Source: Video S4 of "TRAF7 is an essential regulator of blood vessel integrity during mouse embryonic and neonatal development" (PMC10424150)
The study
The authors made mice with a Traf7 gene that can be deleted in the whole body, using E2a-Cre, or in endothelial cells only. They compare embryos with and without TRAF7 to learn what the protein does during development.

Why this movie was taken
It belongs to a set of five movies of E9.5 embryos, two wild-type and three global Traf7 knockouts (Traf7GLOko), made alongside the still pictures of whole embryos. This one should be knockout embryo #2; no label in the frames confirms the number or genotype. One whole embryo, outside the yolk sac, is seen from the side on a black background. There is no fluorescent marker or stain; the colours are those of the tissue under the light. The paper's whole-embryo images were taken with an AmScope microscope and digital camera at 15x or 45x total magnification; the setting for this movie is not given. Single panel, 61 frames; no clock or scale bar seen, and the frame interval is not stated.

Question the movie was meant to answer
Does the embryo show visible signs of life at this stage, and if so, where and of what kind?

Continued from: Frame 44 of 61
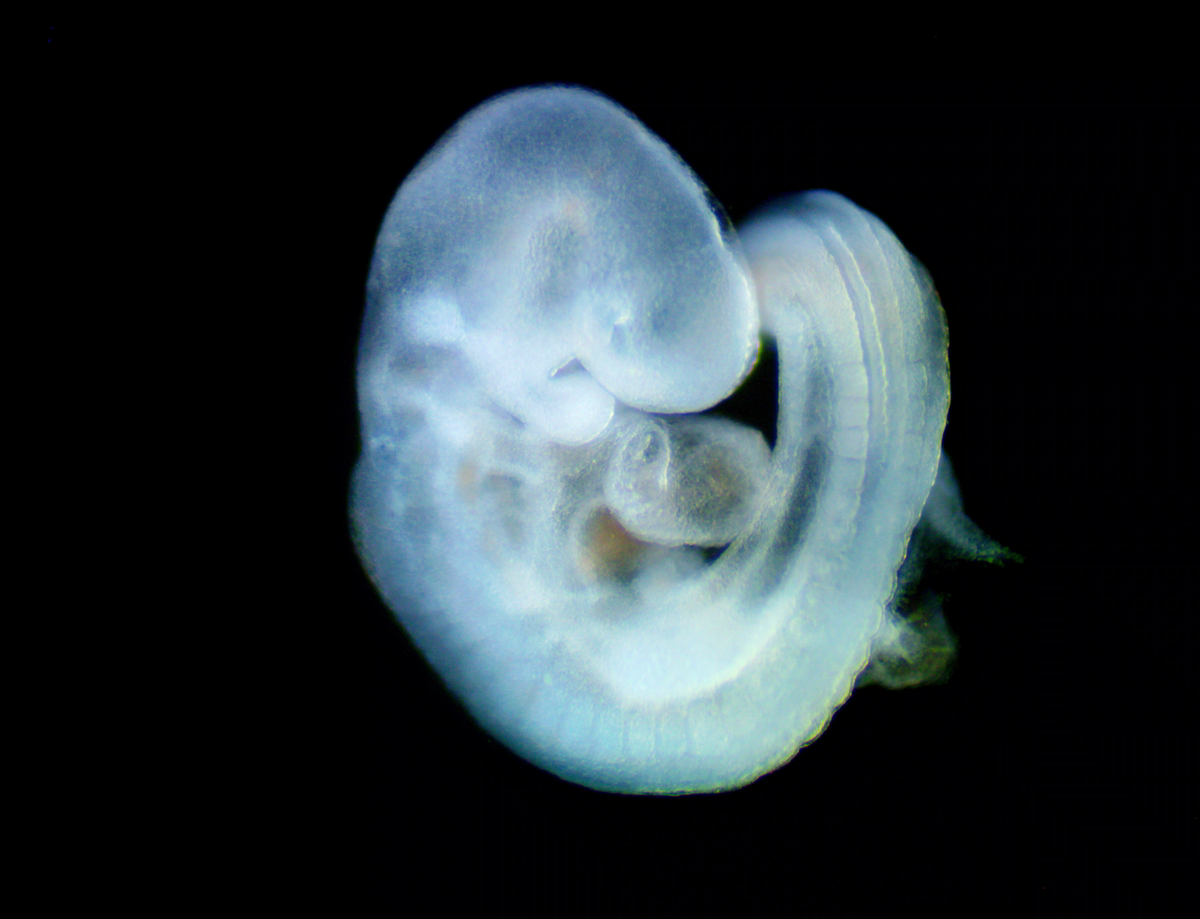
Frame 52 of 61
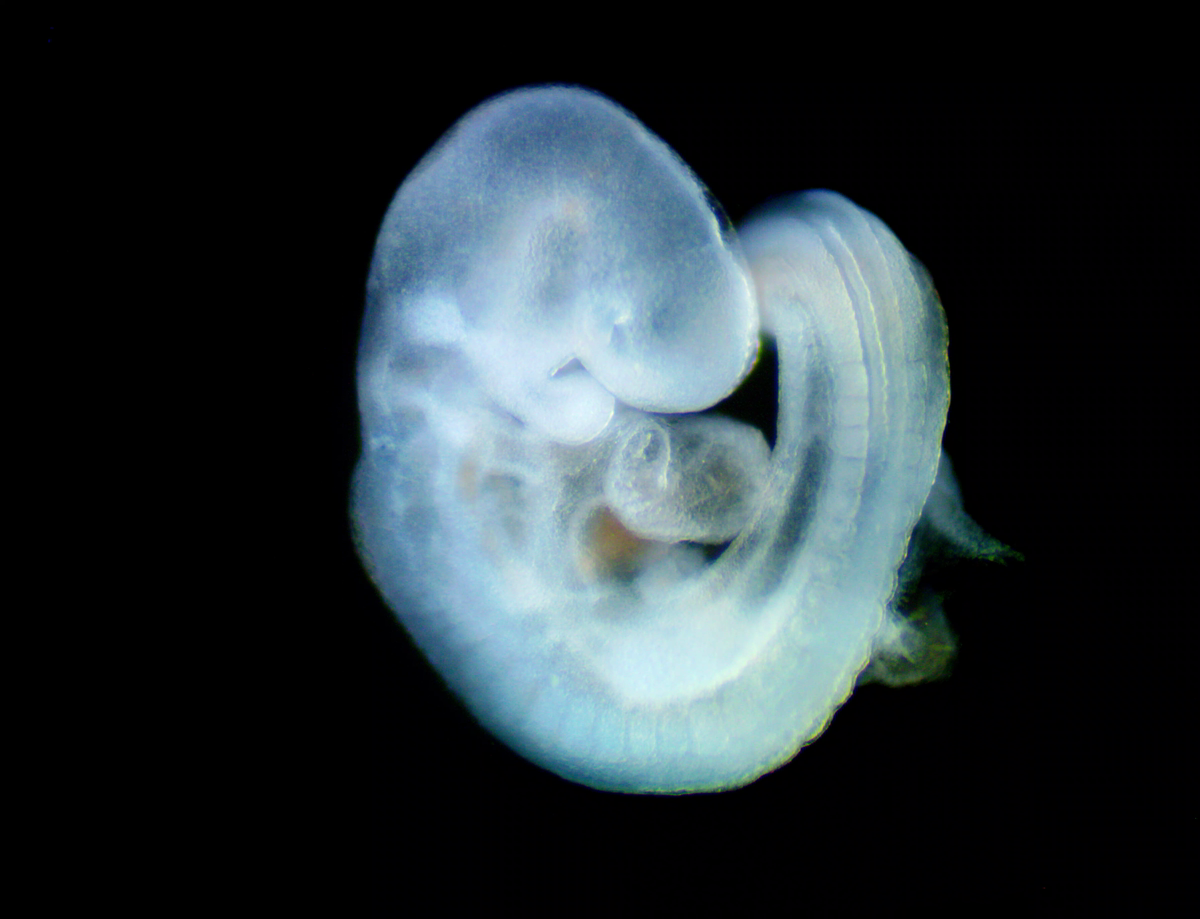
The heart beats twice more, bringing the count to ten since the start. The ventricle leaves its filled state, contracts at frames 46 to 47, refills with a compact brown centre at frames 49 to 50, and contracts again at frames 51 to 52, ending grey with fine pale streaks across the chamber. The lower wall lifts and the far wall draws in at both contractions. The streaked state is therefore the contracted one, and the streaks are probably wall tissue or early trabeculae exposed as the red cells are squeezed aside. The spacing of about five frames has varied by only a frame or so, which suggests a steady pacemaker.

The atrial or inflow blood reddens at both contractions and pales at frame 50. Red cells drifting passively would not repeat this paired, opposite pattern. The dark ventral trunk space neither fills nor pulses, so flow into the circulation is not shown by this view.

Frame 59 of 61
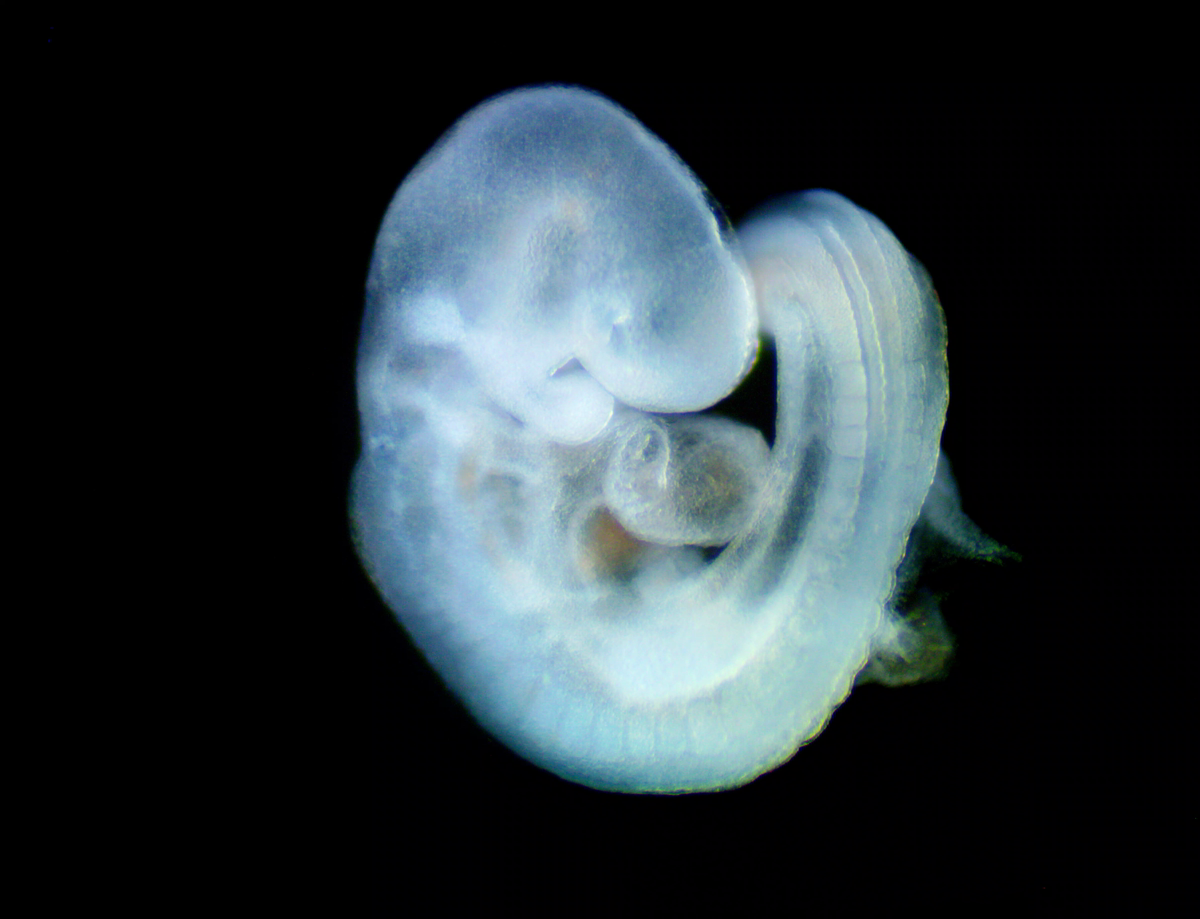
The heart pauses. The ventricle relaxes from the contraction at frame 52, refills by frames 55 to 56, and then simply stays full: its centre remains brown, its lower wall rests in its most expanded position so far, and no contraction comes. At the earlier spacing of about five frames one was due near frame 56 or 57, so a beat has been missed or delayed. The tissue still varies slightly from frame to frame, so the pause is not a frozen picture.

The atrial or inflow blood also pales and then holds still near its palest, with its wall at rest. Both chambers stopping together suggests that no impulse reached either of them, as in a skipped pacemaker discharge, rather than a block between a beating atrium and a silent ventricle; this is a guess, because the atrial movement could be driven passively by the ventricle. Cooling, low oxygen after dissection or the probable genotype could each make the rhythm falter. The pause also shows that the inflow region does not refill on its own between beats, so its reddening depends on the ventricular contraction.

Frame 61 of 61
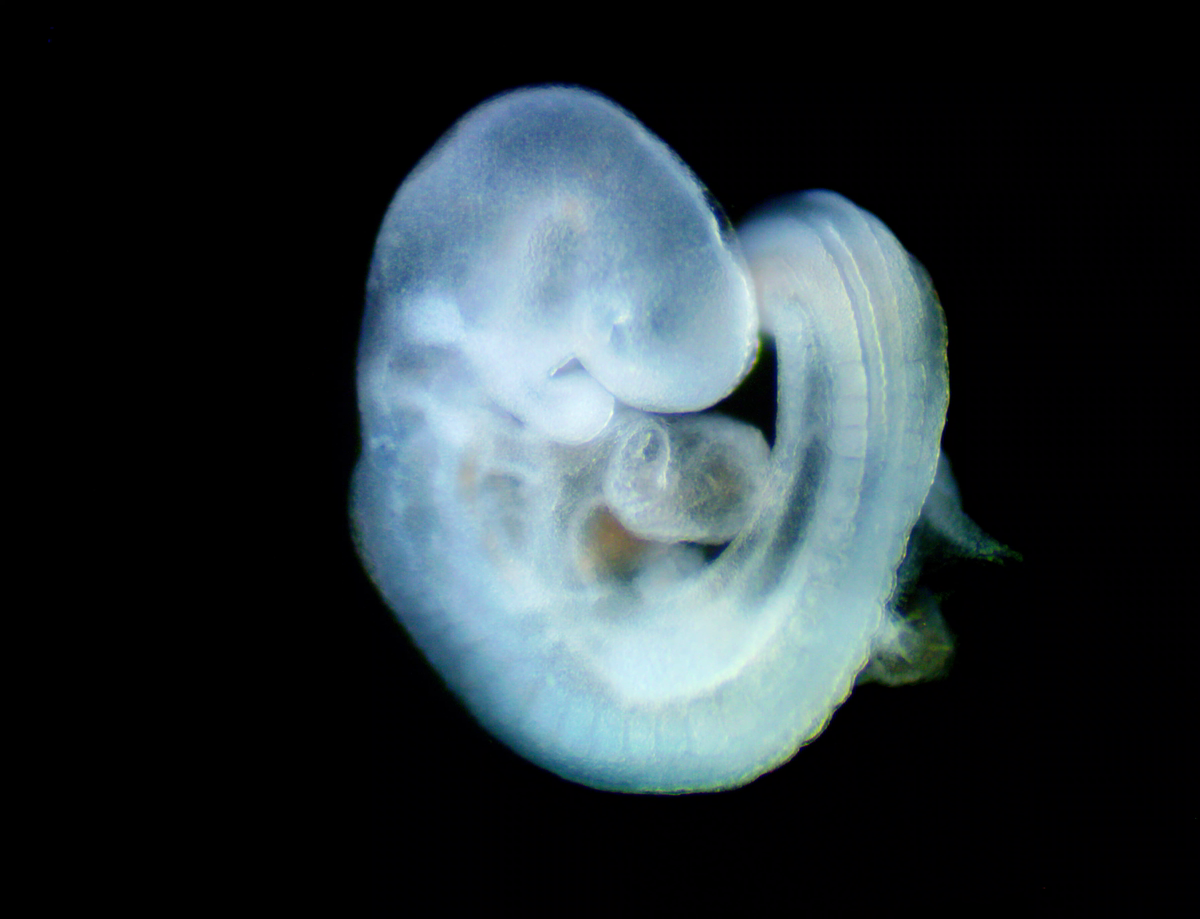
The heart resumes beating at the very end. After a last full, relaxed frame at 60 the ventricle contracts within a single frame: the lower wall lifts and reopens the gap beside the inflow region, the far wall becomes angular, the brown centre shrinks toward the far wall and pale streaks appear. The pattern is that of every earlier contraction, so the pause was a missed or delayed beat and not the end of cardiac activity. It came about ten frames after the previous contraction began, roughly twice the usual spacing, as if one beat had been dropped.

The atrial or inflow blood, pale throughout the pause, reddens again at the same frame, so the two chambers restart together and keep their opposite phase. The embryo is alive, with a rhythmic but interrupted heartbeat of small surface movement. Blood probably shuttles between inflow region and ventricle, but no red cells visibly advance through the trunk, so effective circulation remains unshown. Without a known frame interval the rate per minute cannot be given, nor a TRAF7 effect separated from dissection and cooling.

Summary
At E9.5, myocardium normally drives a wave from atrium through ventricle to outflow tract, pushing primitive red cells through endothelium-lined vessels. Times are frame numbers only, as the interval is unknown. This embryo, probably a Traf7 knockout, is turned, with brain vesicles, first arch, somites and a looped heart, and the heart beats. The ventricle contracts ten times between frames 4 and 52, about every five frames (near frames 4, 9, 14, 18, 23, 29, 35, 40, 46 and 51). At each contraction its lower wall lifts by about 2% of the chamber's height, its far wall becomes angular, and its brown, blood-filled centre turns grey and streaked; then it relaxes and refills. The blood in the atrial or inflow region does the opposite, reddening as the ventricle contracts and paling as it fills. After frame 52 the ventricle fills and stays relaxed to frame 60, a missed or delayed beat, then contracts again at frame 61. No moving blood is visible in the trunk, and otherwise the embryo only drifts as a whole.

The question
Yes: the embryo shows a sign of life, a rhythmic heartbeat in the looped heart beneath the first arch. The best evidence is that wall position and blood tint in the ventricle change together, again and again, with the inflow blood in opposite phase, while head and somites show no such local change. The stroke at the surface is small, but the beat is plain once the frames are followed in order. Which chamber contracts first cannot be resolved at this sampling, and flow into vessels cannot be followed. The still trunk does not argue against life, because skeletal muscle is not yet functional. All four companion embryos also beat, with cycles of about four to six frames. Genotype is unconfirmed and cooling or low oxygen could alter the heart, so no effect of TRAF7 loss can be inferred.

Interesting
1. The heart pauses between frames 52 and 61, about twice its usual cycle, and both chambers rest together. A skipped pacemaker impulse fits better than a block between atrium and ventricle. Confidence is high for the pause, low for its cause; in other work low oxygen slows E9.5 hearts (PMC3229565). Test: longer recordings of wild-type and knockout littermates at 37 °C with calcium imaging of the inflow region, atrium and ventricle.

2. Blood appears to shuttle between the inflow region and the ventricle, and the inflow region does not refill during the pause. This could be backflow through a junction that still lacks valves, which in other work also occurs in the wild-type left ventricle at E9.25 (PMC7403774), or poor venous return once the yolk sac is removed. Confidence is moderate for the opposite phase, low for net flow. Test: image with the yolk sac attached, tracking labelled red cells.

3. The ventricle's contents change more than its outer wall, and pale streaks appear at each contraction. Cardiac jelly may cushion the inner squeeze, and the streaks may be early trabeculae. In other work the CCM–MEKK3–KLF2/4–ADAMTS pathway controls jelly breakdown (PMC13312918), and TRAF7 promotes MEKK3 and KLF2/4 signalling (PMC12801879), so its loss might alter the jelly. Confidence is low. Test: fast optical coherence tomography, then hyaluronan, versican, endocardial and myocardial staining.

4. A small brown patch dorsal to the pharyngeal arches persists throughout and does not change colour with the heartbeat. It could be blood in a cardinal vein or arch artery, or leaked red cells from a fragile vessel. Confidence is low. Test: section and stain for PECAM1 and TER-119, asking whether red cells lie inside endothelium.

